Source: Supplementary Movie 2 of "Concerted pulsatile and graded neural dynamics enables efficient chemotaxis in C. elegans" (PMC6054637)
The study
The authors image calcium in chemosensory neurons of C. elegans, in worms held in a microfluidic device and in freely crawling worms, to ask how smooth gradients of the attractive odorant diacetyl are encoded and how this relates to navigation.

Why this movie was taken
To record AWA activity during free movement. A briefly starved young adult crawls on agar under a raised coverslip; a 1 µl diacetyl drop (1.2 M) was placed 30 mm from its start. AWA expresses the calcium sensor GCaMP (brighter when calcium rises); the exact strain is not stated for this movie. A motorised stage tracks the worm (10× objective, 2 frames/s). Top left: fluorescence image, green. Top right: track, coloured by AWA signal (no colour key), dot = current position, red X = target, scale bar 5 mm. Bottom: AWA signal (arbitrary units) against time, about 0 to 4.5 min, vertical line = current time. The full track and curve are drawn from the first frame. Playback is 9× accelerated.

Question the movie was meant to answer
How does AWA activity vary over time as the worm moves in the gradient, and how does it relate to the worm's movement?

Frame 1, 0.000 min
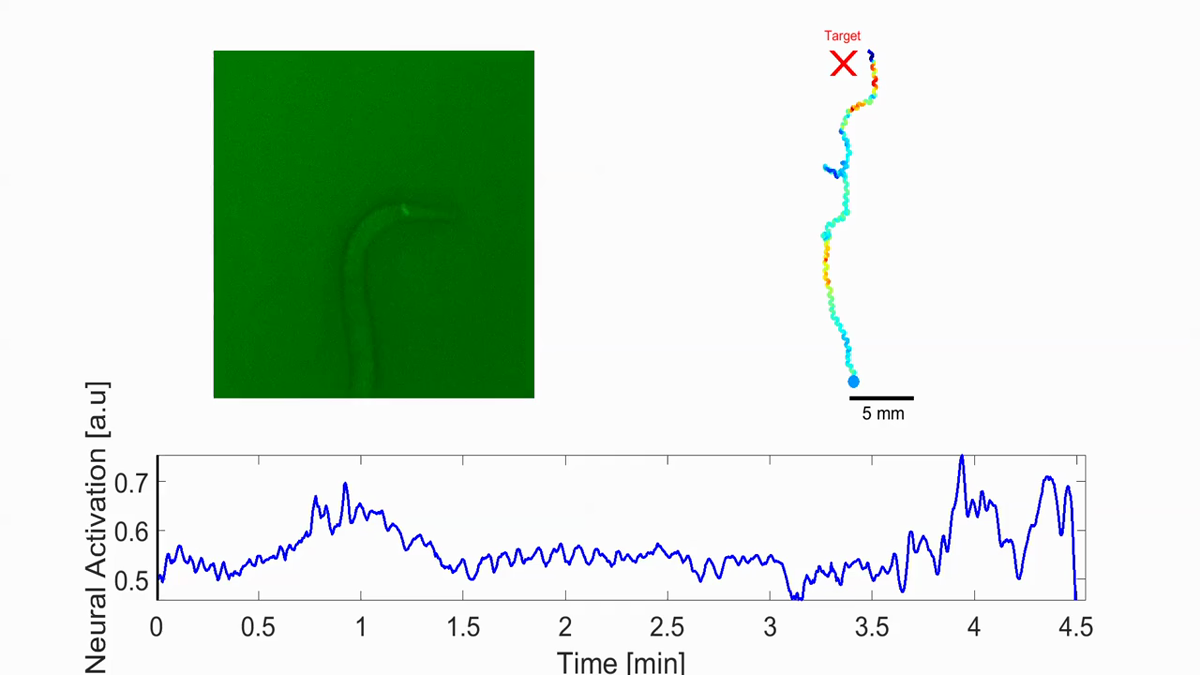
AWA is a pair of olfactory neurons whose ciliated dendrites reach the nose tip, where, from other work, diacetyl binds the receptor ODR-10. G-protein signalling then opens TRPV channels (OSM-9/OCR-2), and voltage-gated channels amplify the calcium entry that GCaMP reports. AWA passes this to interneurons such as AIA, AIY and AIZ, which bias turning and reversals. Because a crawling worm changes the concentration at its own nose, sensation and movement form a closed loop. The experiment asks whether AWA calcium follows the absolute odour level, its rate of change or something more adaptive, and how that matches the worm's path.

At time zero the worm is at the start of its track, far from the target, where diacetyl is probably dilute. AWA is near baseline, about 0.5 on the trace, and its glow is a small spot set back from the nose, presumably the cell bodies, with left and right unresolved and the cilia too faint to see. The anterior body is sharply bent, pointing the nose across the target direction, which could be an ordinary crawling bend or a turn; one frame cannot distinguish them. The pre-drawn record previews episodes of high activity separated by a long, quieter stretch, so AWA does not simply climb steadily toward the source.

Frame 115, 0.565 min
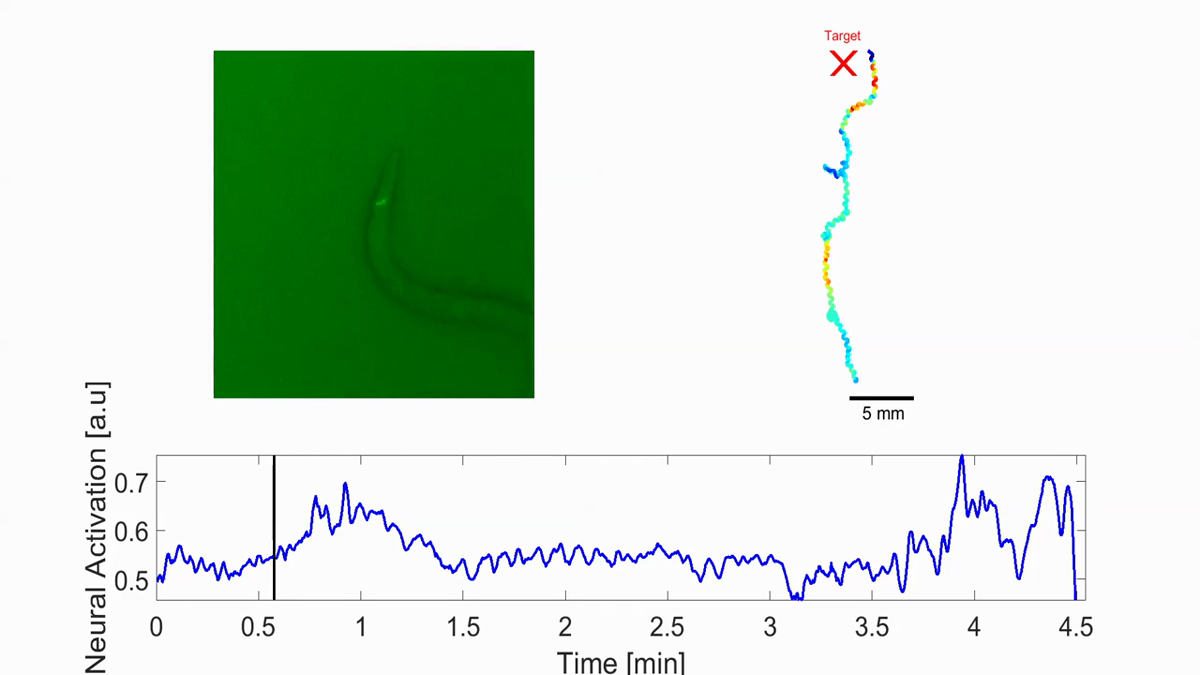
The worm is on a sustained forward run up the presumed diacetyl gradient, and AWA calcium is only beginning to rise. It has advanced about 5.5 mm in 34 s, roughly 0.16 mm/s, with no reversal or sharp reorientation along this stretch. Its head swings alternately to either side, so the bend at time zero was most likely part of the ordinary crawling wave.

AWA rose briefly to about 0.57 near 0.1 min, slipped back to about 0.5 by 0.3 min, then climbed slowly to about 0.54. That gain is no larger than the earlier ripple, but it is more sustained and leads into the first large episode on the trace. Probably a growing odour input is starting to outpace adaptation in AWA, though concentration at the nose is not measured, and head tilt or focus could cause some of the ripple. The worm was already heading toward the target before any strong AWA response, so a large calcium rise was not needed to set this course.

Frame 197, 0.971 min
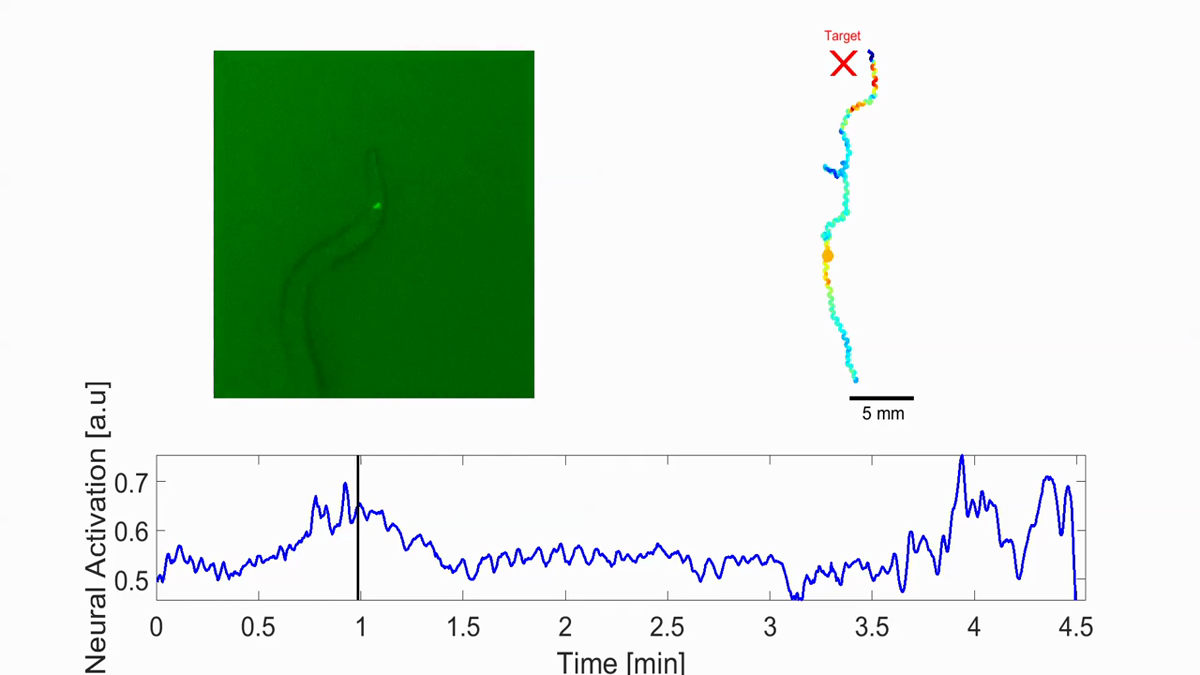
AWA has entered its first strong calcium episode as the worm speeds up its forward run, now aimed more directly at the target. The reporter climbs gradually from about 0.54 to 0.60, jumps to about 0.67 near 0.78 min, sags, peaks near 0.70 at about 0.92 min, dips to about 0.61 and is now near 0.65. The soma region glows visibly brighter than at 0.565 min.

The worm gains nearly 5 mm toward the target in 24 s, without a reversal or sharp turn. It accelerates from about 0.17 to 0.23 mm/s by 0.75 min, with slightly faster head swings (about 2.9 s per cycle), then slows to about 0.12 mm/s. Faster approach and probably a steeper gradient would both make odour rise faster at the nose, with receptor current recruiting voltage-gated calcium entry. Yet the highest peak comes once the worm is already slowing, so speed alone does not set AWA's level. The dips during continued approach argue against a simple concentration readout and could reflect adaptation or pulse-like dynamics. The two main peaks are about 8 s apart, nearly three head cycles, so they are not one pulse per swing. In this study's restrained worms, a smooth diacetyl ramp also evokes repeated AWA pulses, so pulsing does not need crawling. High AWA activity accompanies sustained running here, but does not prove it causes it.

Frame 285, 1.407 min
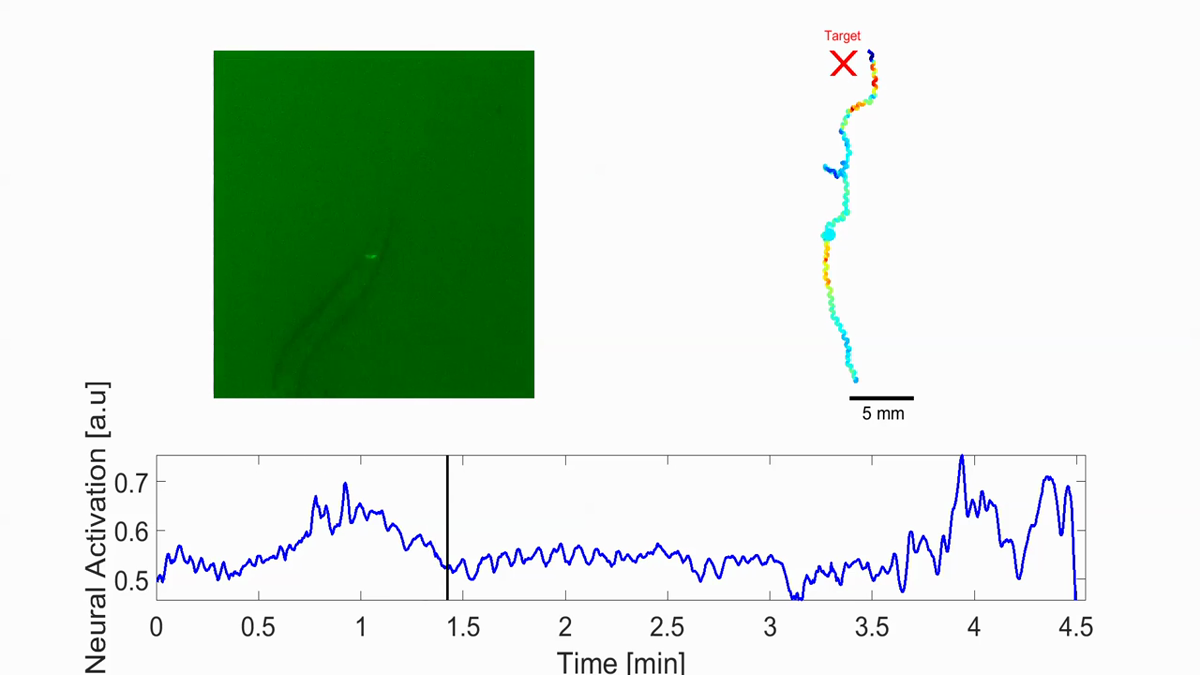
AWA calcium returns to baseline as the worm's advance toward the target slows, stops and finally turns into a reversal. The reporter falls in steps, from about 0.65 to 0.63 by 1.1 min and 0.56 by 1.22 min, rebounds slightly to 0.59, then drops to about 0.52. The soma region dims with it.

The worm nets only about 1.7 mm in 26 s, slowing from about 0.12 mm/s to 0.05 mm/s by 1.25 min. From about 1.36 min it slides backward with its head still facing broadly toward the target, losing roughly 0.3-0.4 mm by the end of this interval. This is the first reversal of the recording.

Because the worm is nearer the target than when AWA was strongly active, this decline further weakens a simple absolute-concentration readout. Slowing began while AWA was still high, and calcium fell from about 1.1 min, roughly 15 s before the reversal. Slower movement would reduce the rate of odour increase, while adaptation would shrink receptor and voltage-gated calcium currents; both probably contribute. The fall in AWA may then have released reversal circuits: this study's optogenetic movie is described as showing worms tending to back up when AWA activation stops. One sequence cannot show that AWA triggered the reversal here.

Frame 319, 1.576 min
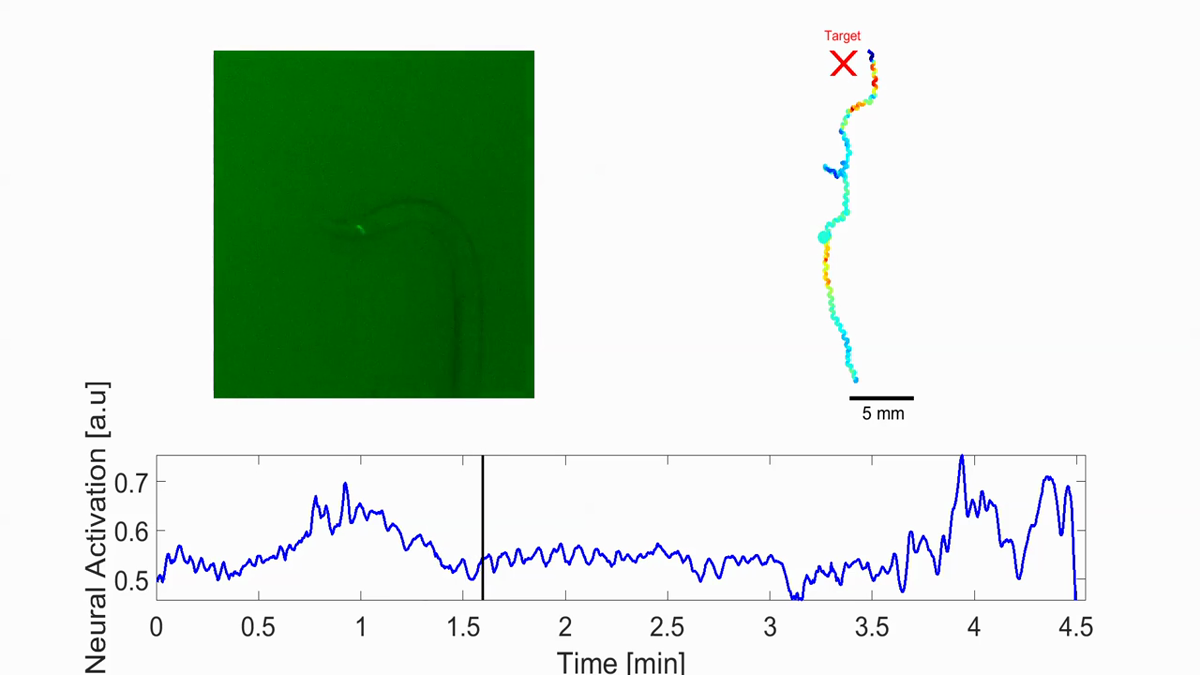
The worm finishes its short reversal and then reorients in place while AWA stays near baseline. It keeps backing until about 1.48 min, roughly half a millimetre in all, while its rear swings up into view beside the front. Its body folds so deeply that the rear lies alongside the front near 1.5 min, straightens as the worm begins to creep forward, then bends again so that the head points across the target direction. Over about 10 s it nets only about 0.3-0.4 mm, none of it toward the target. These are much deeper bends than those of the earlier run, so the stall is a reversal followed by turning, much like a pirouette, rather than slow crawling.

The AWA reporter wavers from about 0.52 to 0.54, dips to 0.50 near 1.54 min and recovers to about 0.54, no more than its usual ripple. That dip comes after the backing has ended, so neither it nor any other large calcium change accompanies the deep bends. In other work, falling attractant input favours reversals and turning through interneurons such as AIB and AIY. The preceding decline in AWA fits that, though a spontaneous reversal would look the same, and posture or focus could produce the ripple.

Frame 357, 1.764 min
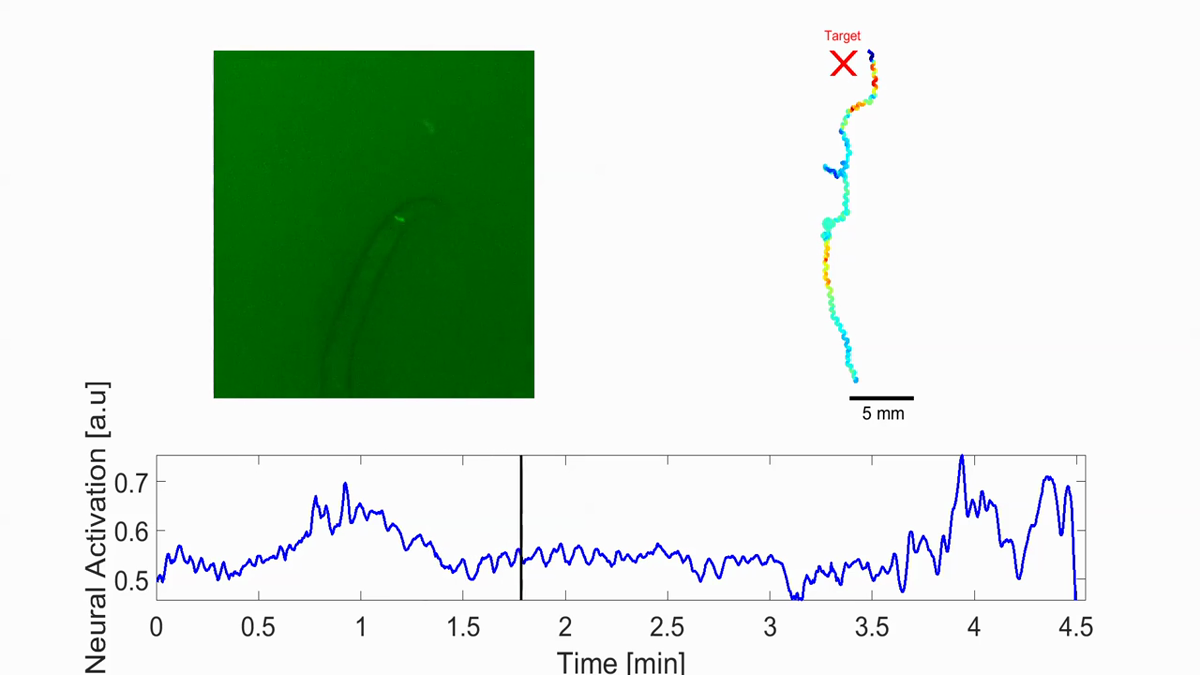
The worm has left its stall and is crawling forward again, although AWA stays close to baseline. Its deep bends relax into alternating head and body bends as the nose swings back toward the target side. In about 11 s it gains roughly 1.1 mm toward the target, or 0.10 mm/s, still slower than during the strong AWA episode. The new course roughly matches the one before the stall, so any turn changed its heading little, which weakens the omega-turn reading.

AWA ripples between about 0.52 and 0.56, with a slight upward drift at most. Renewed approach therefore needs no large AWA response. AWA has probably adapted to the higher background, so this modest, slower odour rise drives little receptor current; an odour rise too shallow to engage voltage-gated calcium entry would look the same. The ripple might reflect small pulses or odour sampling as the head swings, but movement and focus remain possible causes. Other sensory neurons, such as AWC, or ongoing locomotor drive could help restart the run.

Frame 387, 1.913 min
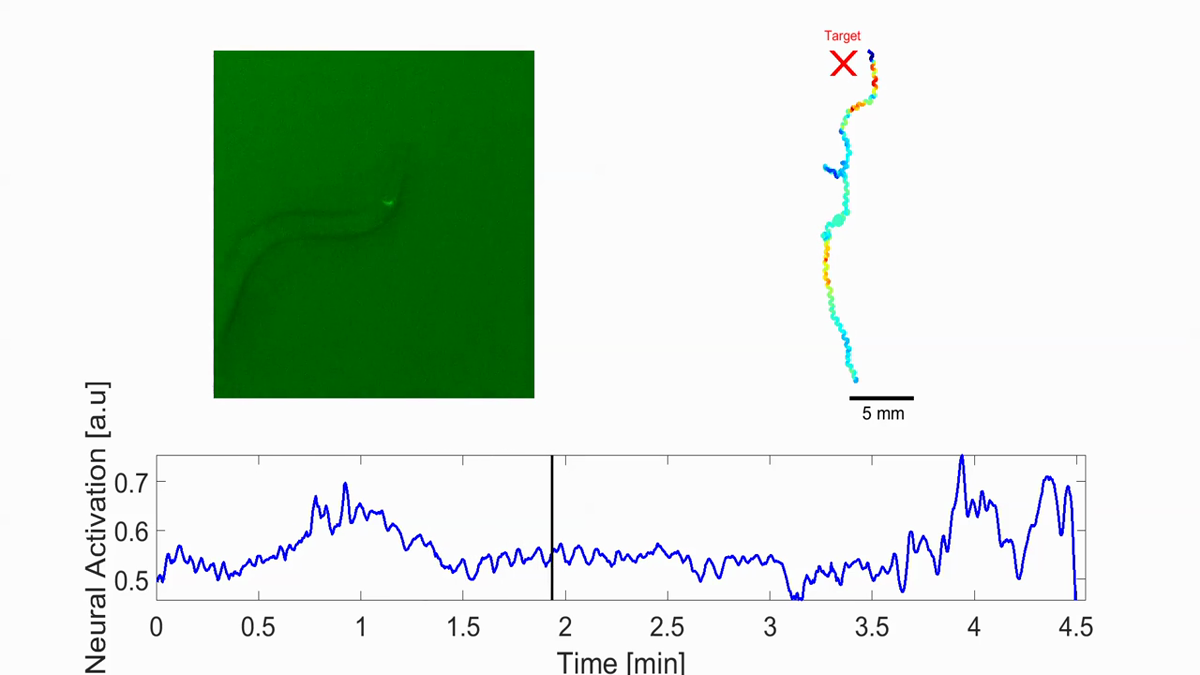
The worm keeps crawling forward but veers off its direct approach, and AWA remains near baseline. In about 9 s it covers roughly 0.9 mm, about 0.10 mm/s as before, yet only about 0.3-0.4 mm of that is toward the target. Its head alternately points sideways and toward the target while the body follows in successive bends, with no visible reversal or deep fold. The previous note's claim that the turn barely changed the heading therefore held only briefly.

AWA calcium only ripples between about 0.53 and 0.56. If the gradient points roughly at the target, an oblique path raises odour at the nose slowly, so adapted AWA would probably receive little net drive. The ripples recur about every 5 s, close to the head-bend cycle here, so they might be odour sampling by the swinging nose, though periodic tilt or focus changes would do the same. The veer comes without a clear AWA fall, so it could reflect biased head bending, other sensory input or spontaneous steering.

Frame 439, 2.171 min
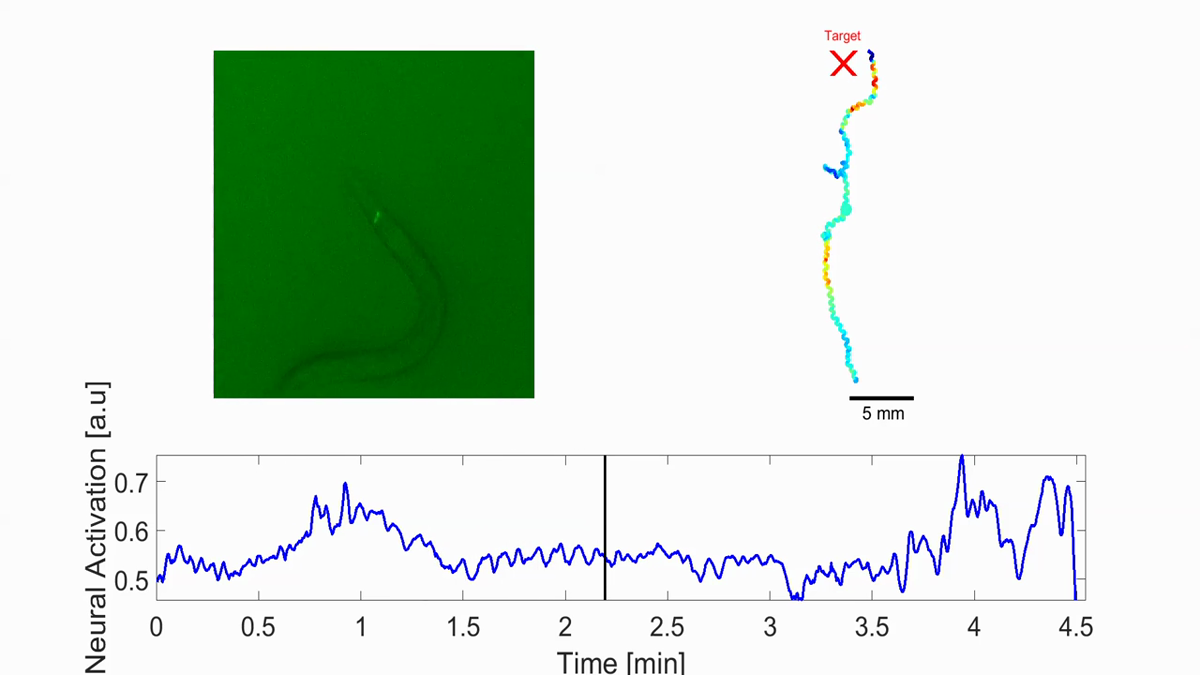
The worm curves back toward the target with AWA still near baseline, so it corrects its course without a large AWA calcium response. Over about 15 s it nets roughly 1 mm, most of it toward the target. At about 0.06 mm/s, this is only a third of its speed during the strong AWA episode. The nose swings through wide arcs, from sideways to toward or slightly past the target, while bends travel along the body. No reversal or deep fold is visible, so gradual steering fits better than a turn.

AWA calcium ripples between about 0.53 and 0.57 and rises about once per head cycle, which takes 6-7 s here. Its peaks near 1.97, 2.06 and 2.15 min fall within about 2 s of the moments when the front of the body leans toward the target, and its troughs come with the sideways excursions. This supports the suggestion that each ripple is tied to a head swing, as expected if the nose samples more odour on the target side. Periodic tilt or focus of the rotating soma would give the same timing, and only three cycles are seen. Slow progress probably keeps the odour rise too shallow to overcome adaptation. Steering could use these small AWA signals, or other neurons such as AWC, biasing the head bends.

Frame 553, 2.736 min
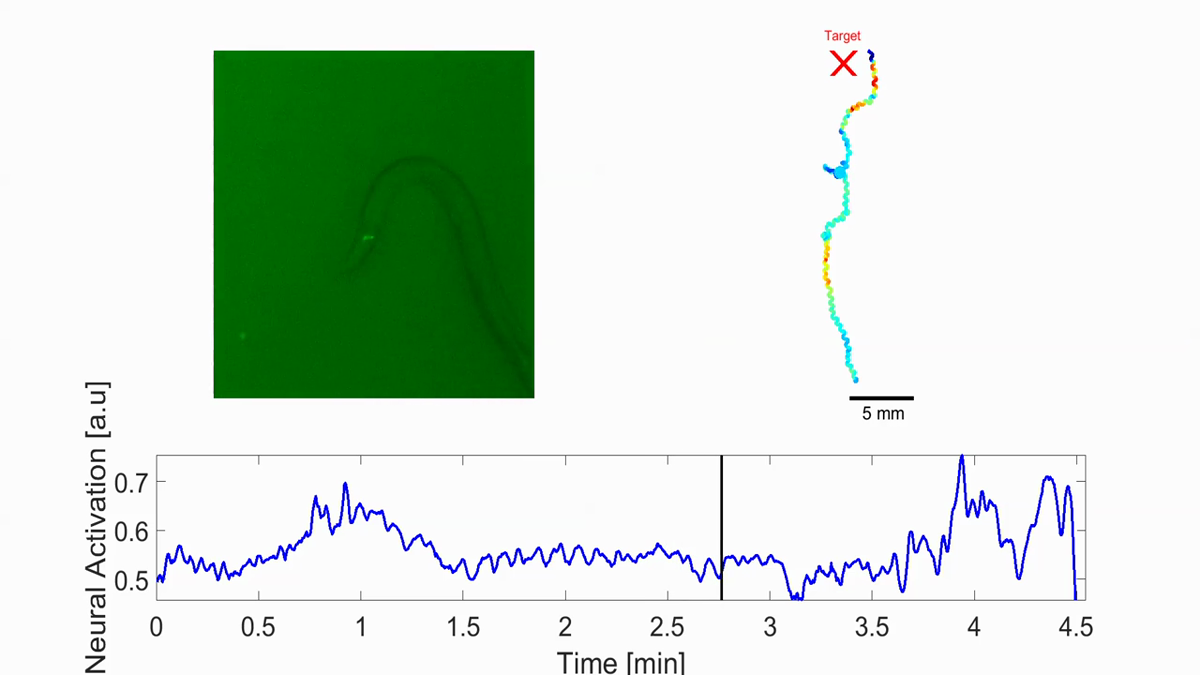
The worm resumes its approach, then begins a deep turn after a small AWA calcium dip. It gains about 3 mm toward the target in 34 s, or 0.09 mm/s. Most of the gain appears to come mid-interval, with the nose pointing mainly toward the target. By the end the front of the body hooks over so far that the nose points away from the target, much deeper than the earlier head swings.

AWA creeps up to about 0.57 near 2.45 min, falls to 0.50 near 2.66, rebounds to about 0.54, dips again and is now recovering. This fall is somewhat larger than the usual ripple, and its first trough comes while the worm is still in a shallow crawling posture, so the hook itself did not cause it. Adaptation or a local flattening of odour probably reduced AWA's drive, which could release turning through AIB and AIY. One small dip cannot exclude a spontaneous turn, and no reversal is resolved.

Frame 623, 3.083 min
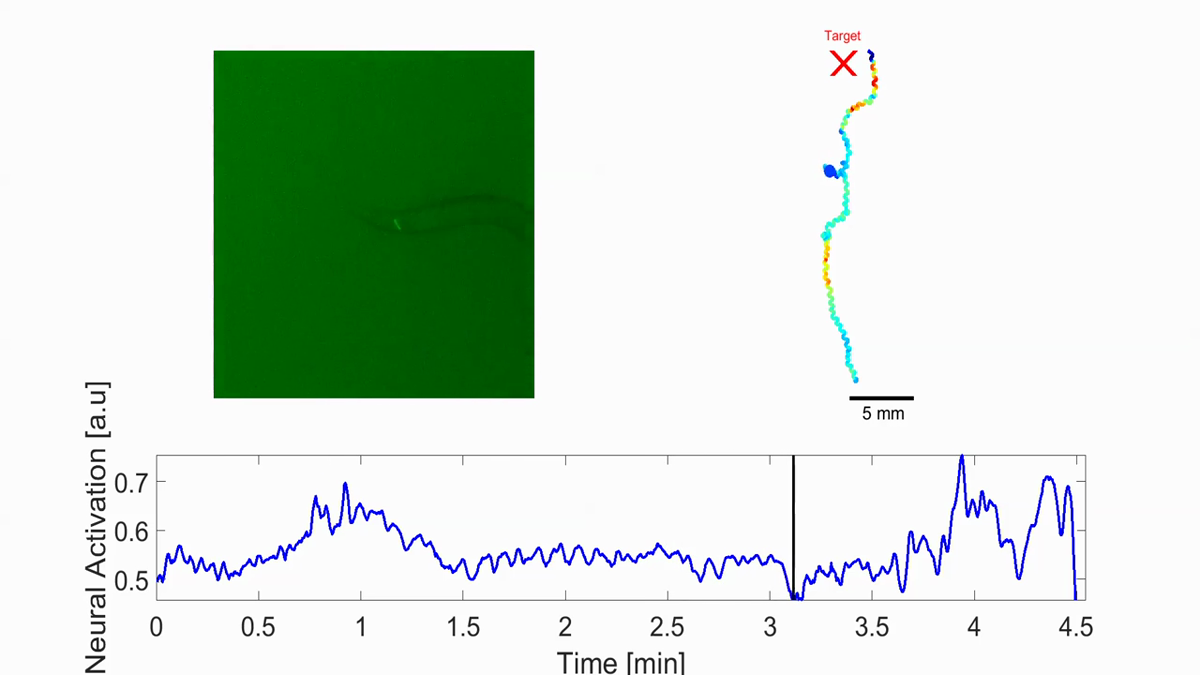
The worm runs sideways across the presumed gradient, then backs up as AWA calcium falls to its lowest level so far. The earlier hook therefore rotated its course to roughly perpendicular to the target, not away from it. It travels about 1.2 mm along this side path, with the nose mainly sideways and later swinging targetward, while AWA stays near 0.54. A flat response fits a path along which odour changes little.

From about 3.06 min on the trace clock the worm reverses, and within a few seconds AWA drops from about 0.53 to 0.46. By the end it has withdrawn more than half a millimetre, back along its side path and away from the target with its head still facing outward, and its L-shaped front straightens as if pulled along its own track. This is a faster reversal than the one near 1.4 min.

The calcium trace only begins to sink as backing starts, and most of its fall comes while the worm is already moving backward. Here, unlike the first reversal, no clear AWA decline precedes the backing, so retreat down the gradient probably lowered odour at the nose and cut AWA's drive. The drop below the usual level suggests AWA had been tonically active. What started the reversal, through AIB and the backward command neuron AVA, is not visible, and defocus may contribute to the fall.

